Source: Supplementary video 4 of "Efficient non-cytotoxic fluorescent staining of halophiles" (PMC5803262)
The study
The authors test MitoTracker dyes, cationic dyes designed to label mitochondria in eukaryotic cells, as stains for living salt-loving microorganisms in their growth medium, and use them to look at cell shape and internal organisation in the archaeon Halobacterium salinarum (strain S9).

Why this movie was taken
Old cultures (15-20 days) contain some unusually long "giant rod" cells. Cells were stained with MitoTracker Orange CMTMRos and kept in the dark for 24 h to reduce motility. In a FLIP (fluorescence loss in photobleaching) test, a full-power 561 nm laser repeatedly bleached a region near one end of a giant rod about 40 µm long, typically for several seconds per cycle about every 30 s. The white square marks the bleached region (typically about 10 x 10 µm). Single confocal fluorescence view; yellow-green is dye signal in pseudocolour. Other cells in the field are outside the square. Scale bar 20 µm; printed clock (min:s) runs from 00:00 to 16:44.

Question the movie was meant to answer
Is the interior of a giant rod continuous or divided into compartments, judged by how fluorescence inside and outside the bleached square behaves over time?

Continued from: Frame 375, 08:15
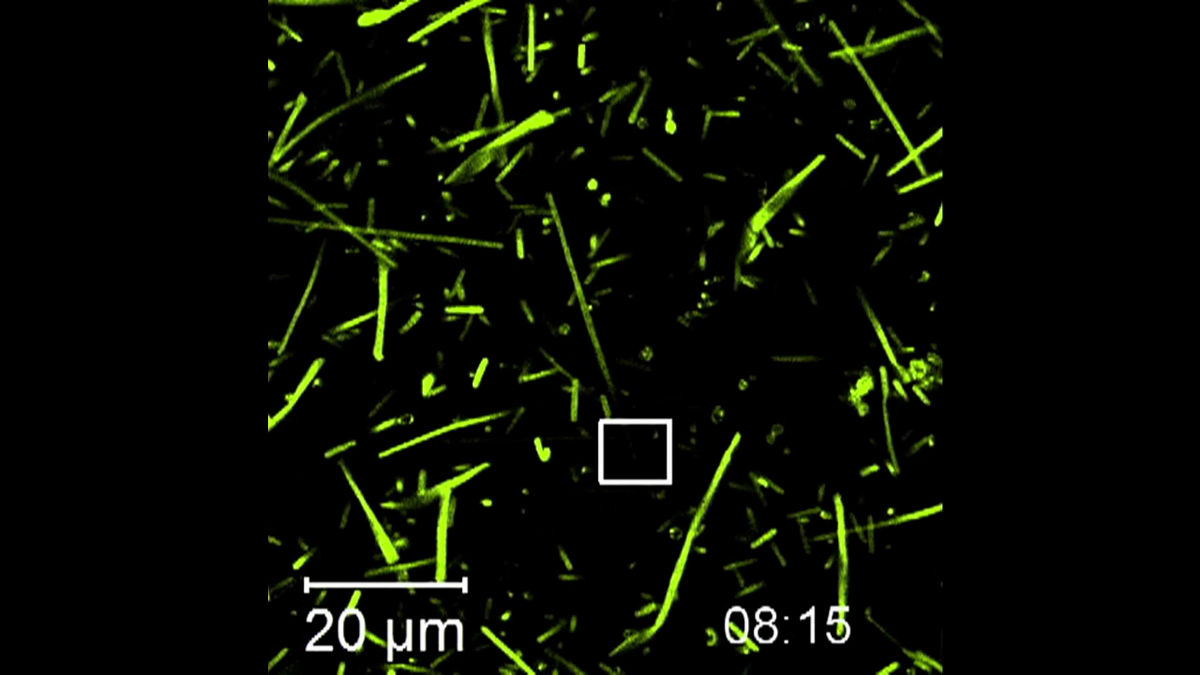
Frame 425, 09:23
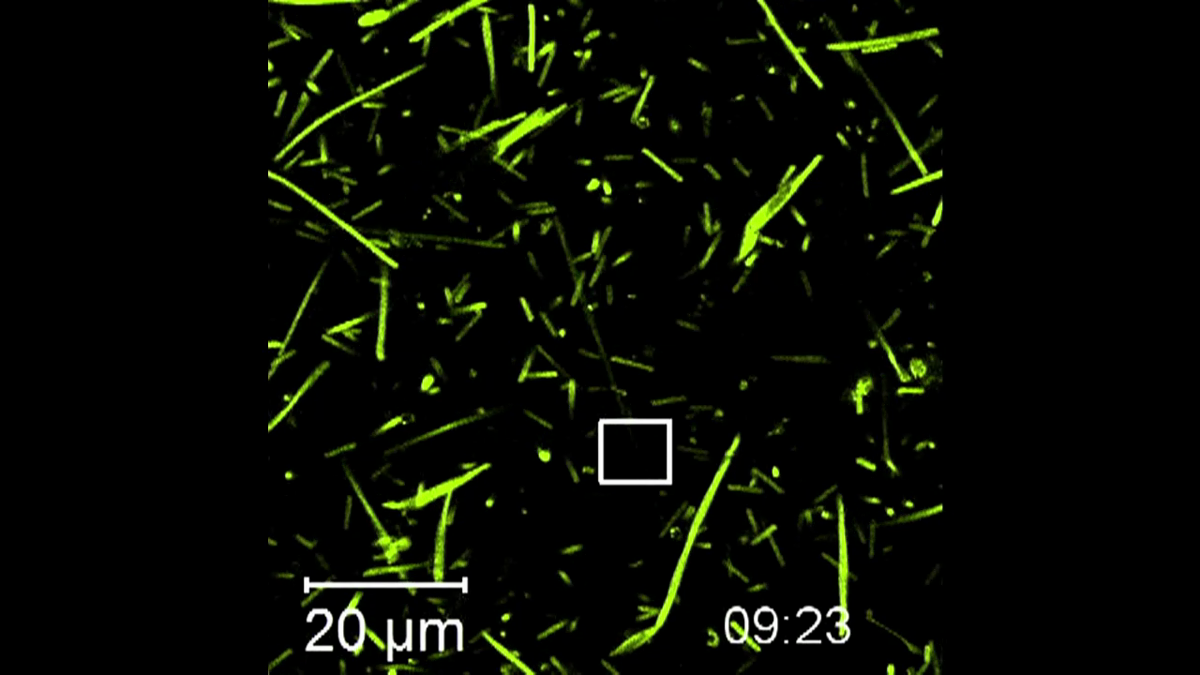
The giant rod slides lengthwise by nearly 3 µm between about 08:42 and 09:10, drawing its far pole toward the square and probably pushing a less-drained stretch of arm into the bleached region. The pole stays sharp and rounded as it passes stationary neighbours, so this is cell movement rather than a pole tilting out of view; weak residual motility or a nudge from other cells could drive it.

The streak inside the square reaches deeper and brighter at 08:48 than in the previous round, and it grows again by 09:20. Some of that signal was therefore carried in by the moving cell, and some diffused. The last few µm before the square also regain signal from 08:37, before the slide begins, so their near-disappearance at 08:15 was partly tilt, although an overlapping short neighbour may contribute. The arm otherwise weakens slightly and stays continuous, with no step suggesting a septum.

Between 09:20 and 09:23 the whole arm fades to a thin trace. Beyond its far pole, the unbleached diagonal rod brightens strongly while the horizontal rod it crosses fades, and many short cells come into view. These opposite changes repeat the 06:18 pattern and fit a focal-plane shift, so 09:23 is a poor measure of dye loss.

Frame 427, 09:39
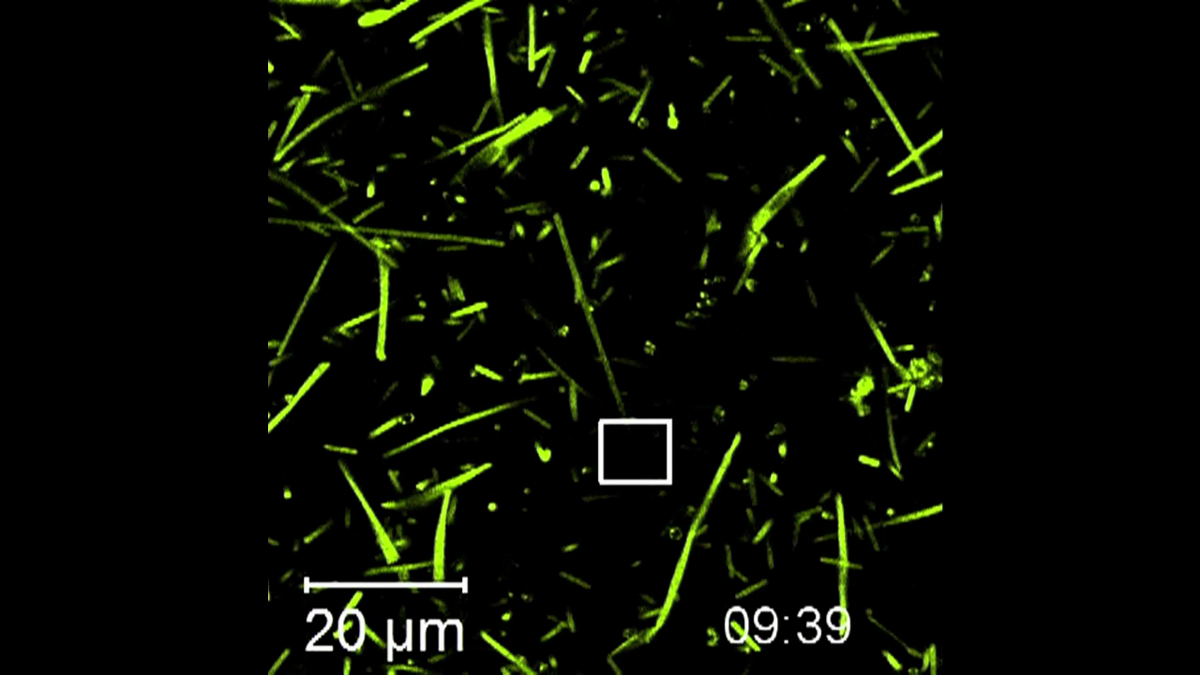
The giant rod has come back into the focal plane with its remaining dye still spread along the arm, so the collapse at 09:23 was not a loss of membrane potential or a sudden drain. By 09:39 the arm is again visible from its far pole to the edge of the square. The unbleached cells beyond that pole reverse too: the diagonal rod fades while the horizontal rod it crosses brightens along its length. These opposite changes fit cells lying at different depths and argue against renewed dye uptake.

The arm dims gently toward the square, with no dark segment or step that would suggest a septum. A slightly brighter spot partway along is probably a short neighbour overlapping it, since one lay there at 09:23 and the giant rod has slid past that place. The segment inside the square is dark because the recording has just skipped the 16 s in which a bleach is given, so its darkness says nothing about how much of the arm's dye can still move.

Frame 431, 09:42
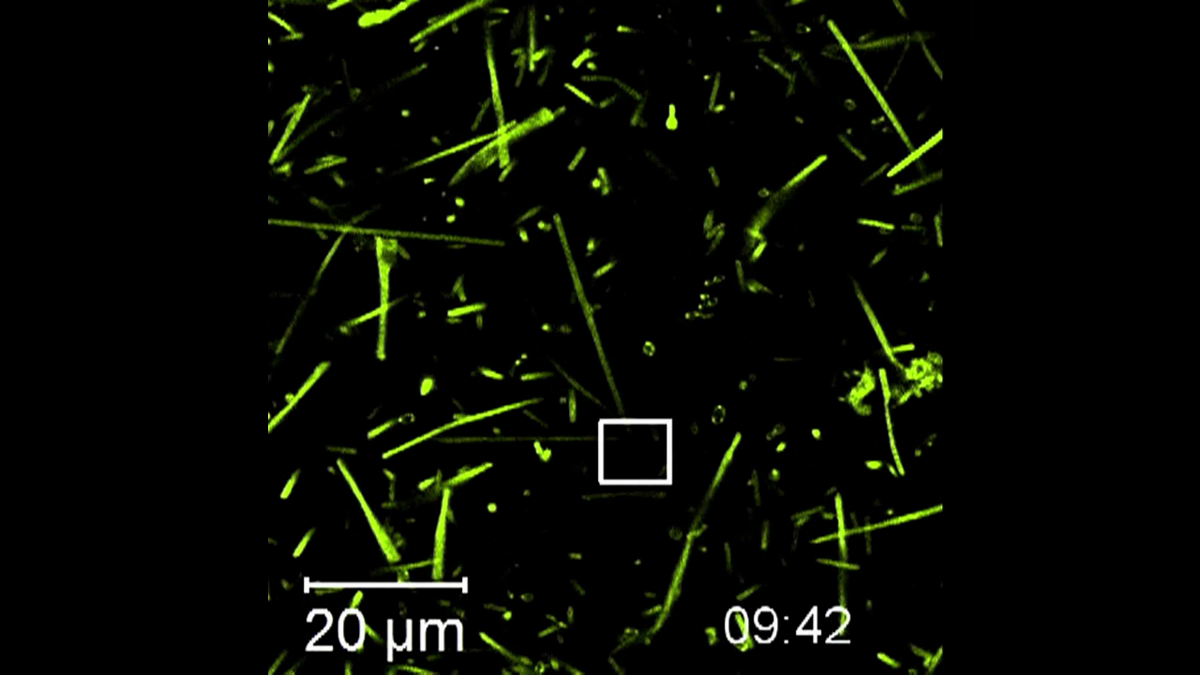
The giant rod shows no clear further drain in these three seconds. What changes is mostly which depth of the sample is in focus. Its arm stays continuous from the far pole to the square and now looks more even, because the far half dims while the middle brightens; the stretch nearest the square does not gain. Dye cannot cross that distance in so short a time, so tilt or a focal change explains the evening-out, and part of the gradient at 09:39 was optical.

Unbleached cells support this: the diagonal rod beyond the far pole disappears, the long rod on the far side of the square fades along its middle, and a curved rod beside the cell clump brightens.

A very thin, faint long rod also comes back into view by 09:40, reaching the square from the side, and a trace of it just inside by 09:42 should not be read as refilling of the giant rod. That neighbour may be pale because it lies out of focus, or because it has itself lost dye to the bleached region.

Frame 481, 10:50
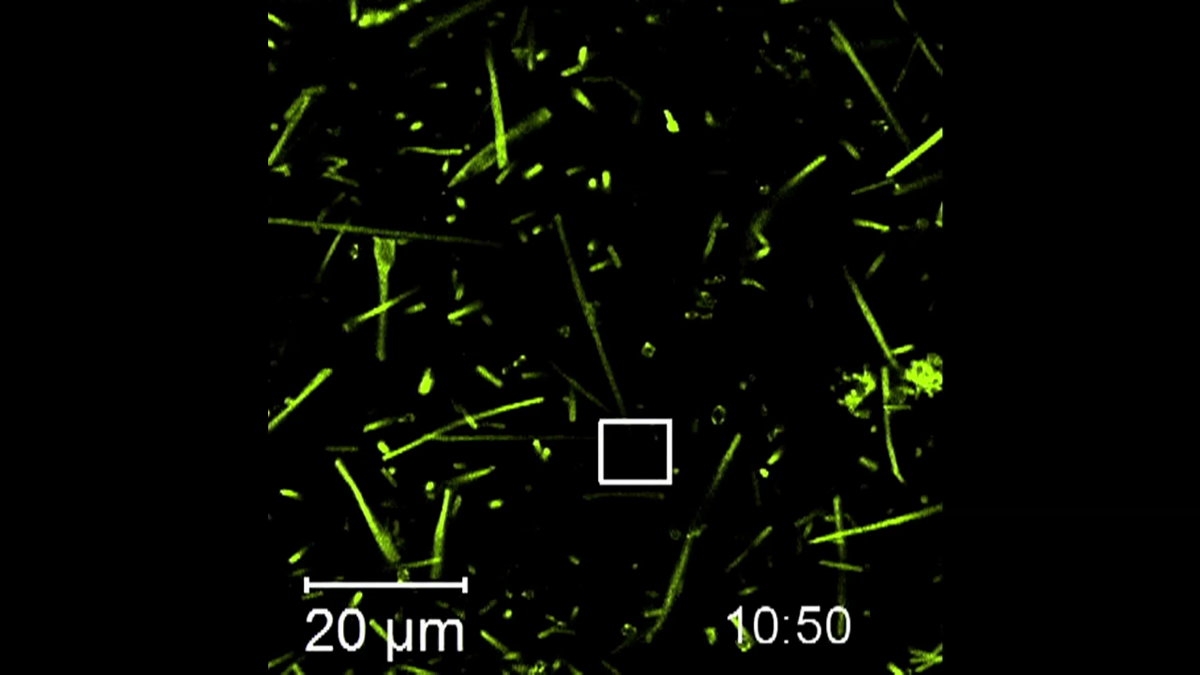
The giant rod is still exchanging dye with its bleached end, though weakly: a faint streak grows out of the arm into the square by 09:56 and again by 10:31, and is gone at the start of the next round each time. The arm itself weakens only a little over this minute and stays continuous from far pole to square, still without a step that would mark a septum. A slow drain with so little dye left in the arm probably accounts for the small refill, although some of the remainder may be bound. Part of the dimming at 10:50 is focal, since unbleached long rods also fade then, including the horizontal rod's free end.

The thin rod reaching the square from the side remains visible, and by 10:50 it fades toward the square while its distant part stays clearer. This makes local dye loss more plausible for this second cell, though tilt could give the same gradient.

The brighter spot on the giant rod's arm persists at the place it held before the rod slid, so it is a stationary neighbour lying across the arm rather than a feature of the rod. Beyond the far pole, one rod pivots between 09:56 and 10:16, showing that some long cells remain only loosely held.

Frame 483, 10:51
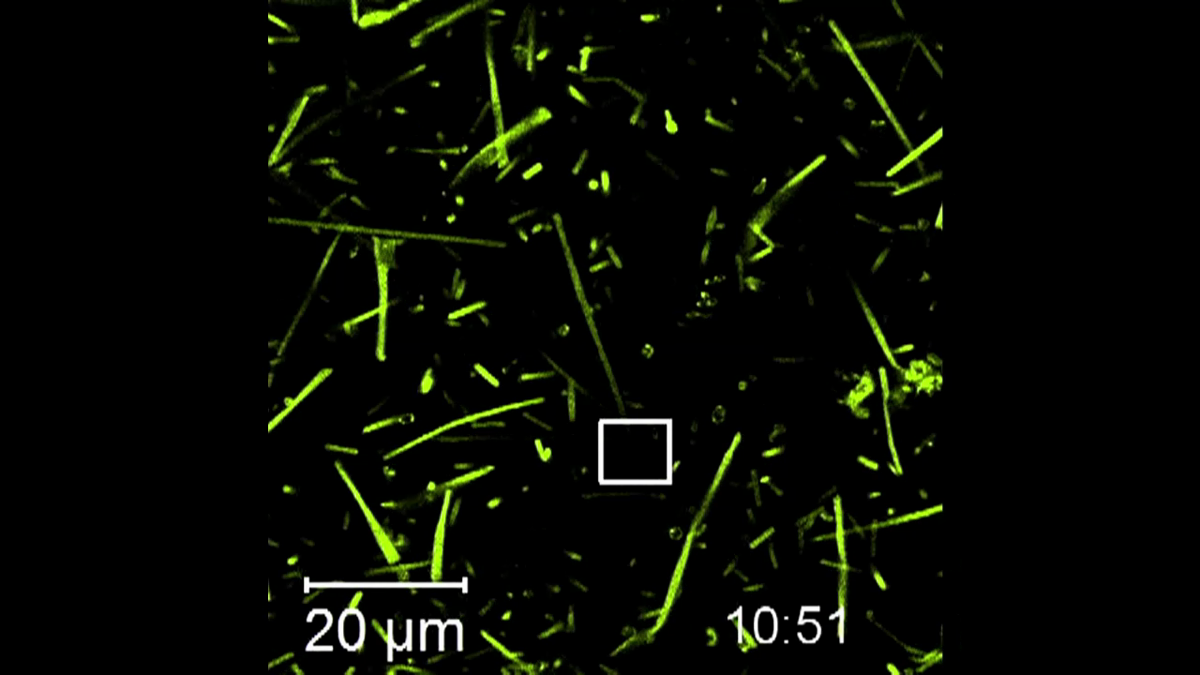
The giant rod has no visible new drain or refill in this second; what changes is mainly which cells lie in the focal plane. Its arm stays continuous from far pole to square and regains much of its brightness, most of all in the far half, so most of the dimming at 10:50 was optical. The square stays dark.

The long unbleached rod on the far side of the square regains brightness along its whole length, and the horizontal rod recovers its free end. Meanwhile, of two crossing rods below the clump, one brightens as the other fades near its tip. Changes this fast fit focus or tilt, not dye uptake. With that neighbour back in focus and still strongly stained, the giant rod's dimness is more convincingly real dye loss.

The thin rod reaching the square from the side nearly vanishes, so its gradient at 10:50 is weaker evidence of local dye loss than I suggested. The brighter stretch partway along the giant rod also returns, where the stationary short neighbour lies across it.

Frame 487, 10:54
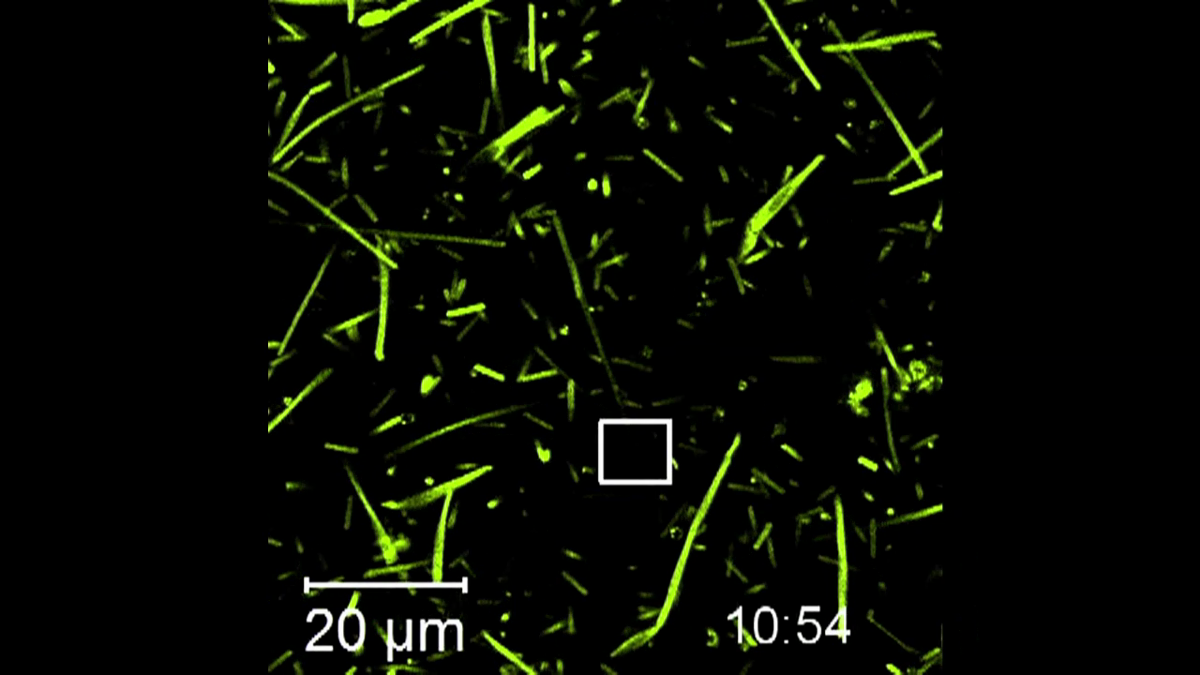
The giant rod shows no detectable exchange in these three seconds. The change is again mostly one of depth: its arm dims progressively through 10:53 to 10:54, while the unbleached diagonal rod beyond its far pole returns, the horizontal rod fades and many short cells appear. This repeats the 06:18 and 09:23 pattern, so the dimming should not be counted as dye loss. The square stays dark, and the faint short cells at its arm-side edge are probably neighbours, not refill.

Only the half toward the square loses brightness; the far half holds. The arm therefore looks wider and brighter from the far pole to about its middle, where the short neighbour that lay alone at 09:23 overlaps it and sharpens the change. A tilted or slightly bent rod with that cell alongside explains this. A junction between compartments is unlikely, because the step appeared within two seconds, with the focal shift.

The spindle-shaped cell across the field broadens and shows a dimmer core, suggesting stronger staining near its envelope, or two cells side by side.

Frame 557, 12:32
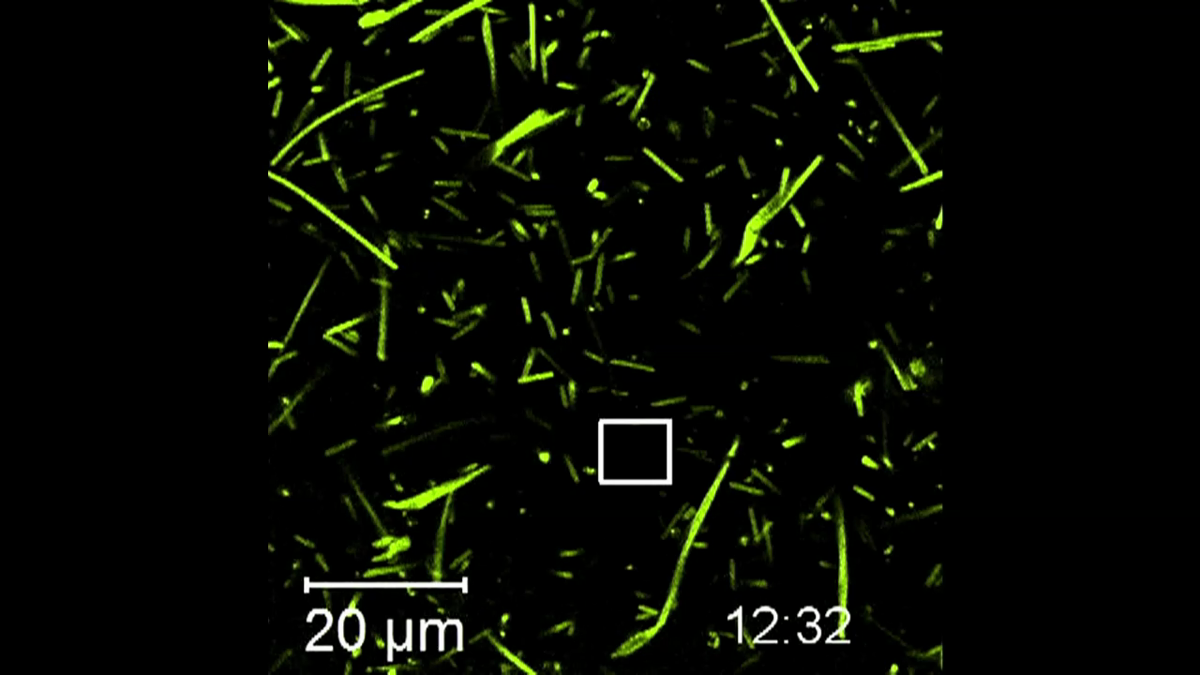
The giant rod loses at most a little more dye over the first 75 seconds, while exchange with its bleached end continues weakly. From 10:54 to 12:09 its arm weakens slightly and stays continuous to the square. A faint streak enters the square by 11:02, by 11:37 and again by 12:10, and is gone after each bleach between, so dye is still crossing the boundary.

The brighter far half seen at 10:54 persists to 12:09, but so do the altered focus of the far-side rod and of the diagonal rod, so a tilted arm in a shifted focal plane accounts for it. The short cell that sharpens the step lies by itself at 12:32, with the arm almost gone beside it, which shows that it is separate. This gives little support for a septum.

By 12:32 the arm has almost vanished, but probably not through dye loss: the diagonal rod beyond its far pole brightens, the horizontal and upright rods beside it fade, and many short cells appear. These opposite changes again fit a focal shift. The spindle-shaped cell's dim core is now less distinct, weakening my suggestion of envelope staining.

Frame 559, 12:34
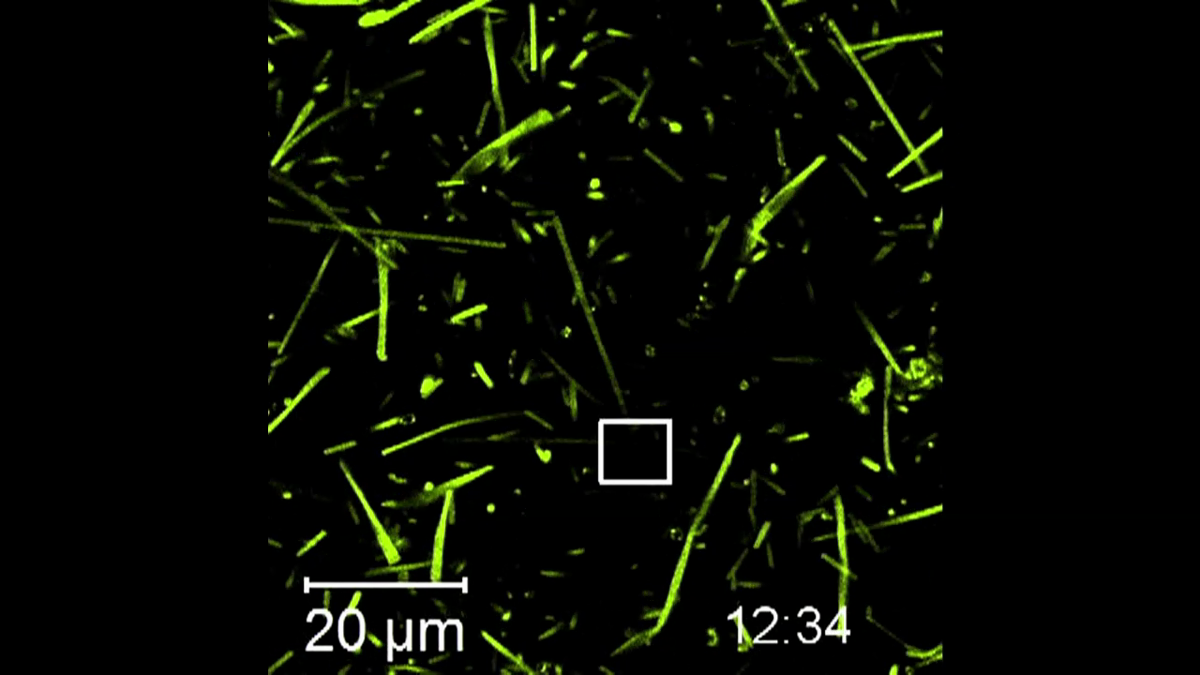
The giant rod has not regained dye; it has returned to the focal plane. Within two seconds its arm reappears as one dim, unbroken line from the far pole to the edge of the square, so its near-disappearance at 12:32 was indeed optical. Nearby unbleached cells support this: the diagonal rod beyond the far pole fades, while the horizontal and upright rods and the curved rod on the near side of the square brighten.

The arm again grades smoothly, to about half the far pole's brightness beside the square, with no step at its middle. The earlier bright far half was therefore a matter of tilt and an overlapping neighbour, and supports a septum even less. A lasting gradient toward the bleached end is what a shared interior with slow transport should show. The square is still dark, as in the first seconds after every bleach, so it does not report on the mobile pool. The horizontal rod is also only moderately bright, so some of the giant rod's dimness may still be depth or general fading.

The thin rod reaching the square from the side returns too, but is very faint throughout. Loss to the square remains plausible, as does poor focus.

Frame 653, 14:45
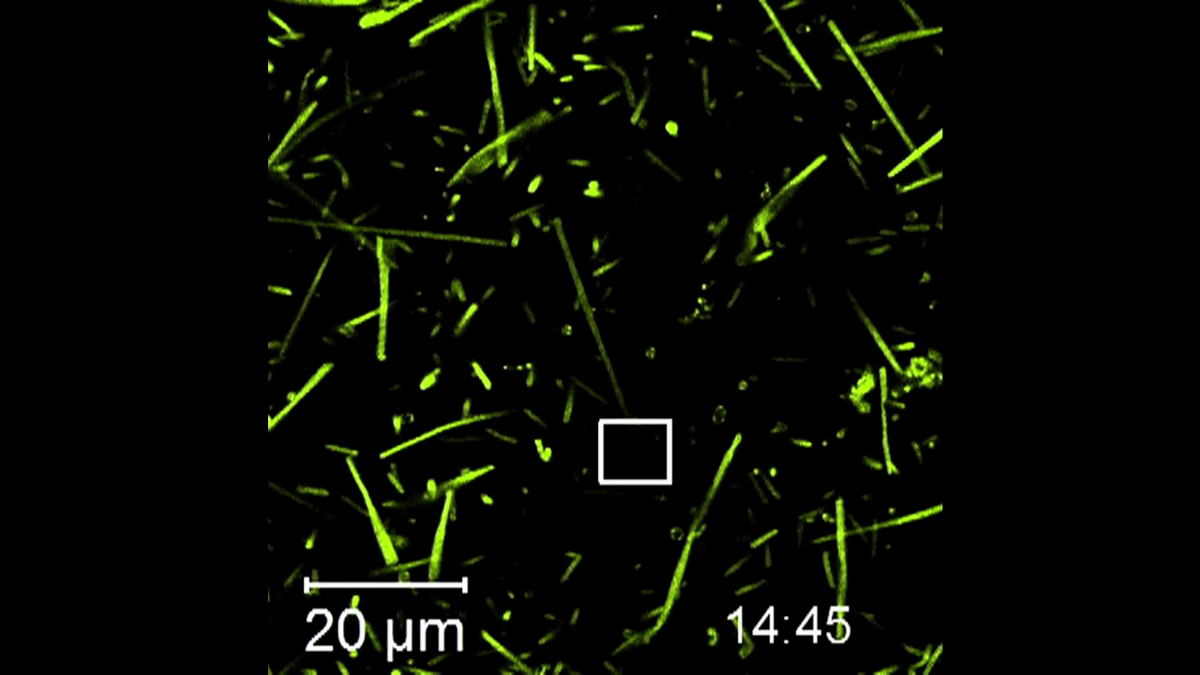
The giant rod is now losing dye only slowly, but its bleached end still refills in every round. From 12:34 to 14:45, four bleaching rounds, the arm fades by roughly 15% and remains one unbroken line. It still grades down toward the square, where it is clearly dimmer than near the far pole. A thin streak extends several µm into the square late in each round, by 12:47, 13:20, 13:55 and 14:28, and is gone again after each bleach.

That continuing refill argues against a barrier having closed at the square. The drain is probably slow because little dye is left to flow down the arm, with some of the remainder perhaps bound. The arm is still much dimmer than the long neighbour across the square, and the unbleached horizontal rod hardly changes over these two minutes, which supports lasting dye loss through a shared interior.

The thin rod reaching the square from the side is clearer at 12:47 and 13:52, when it can be followed up to the square's edge, then nearly disappears by 14:45. These reversals favour focus or tilt and further weaken its use as evidence of local dye loss.

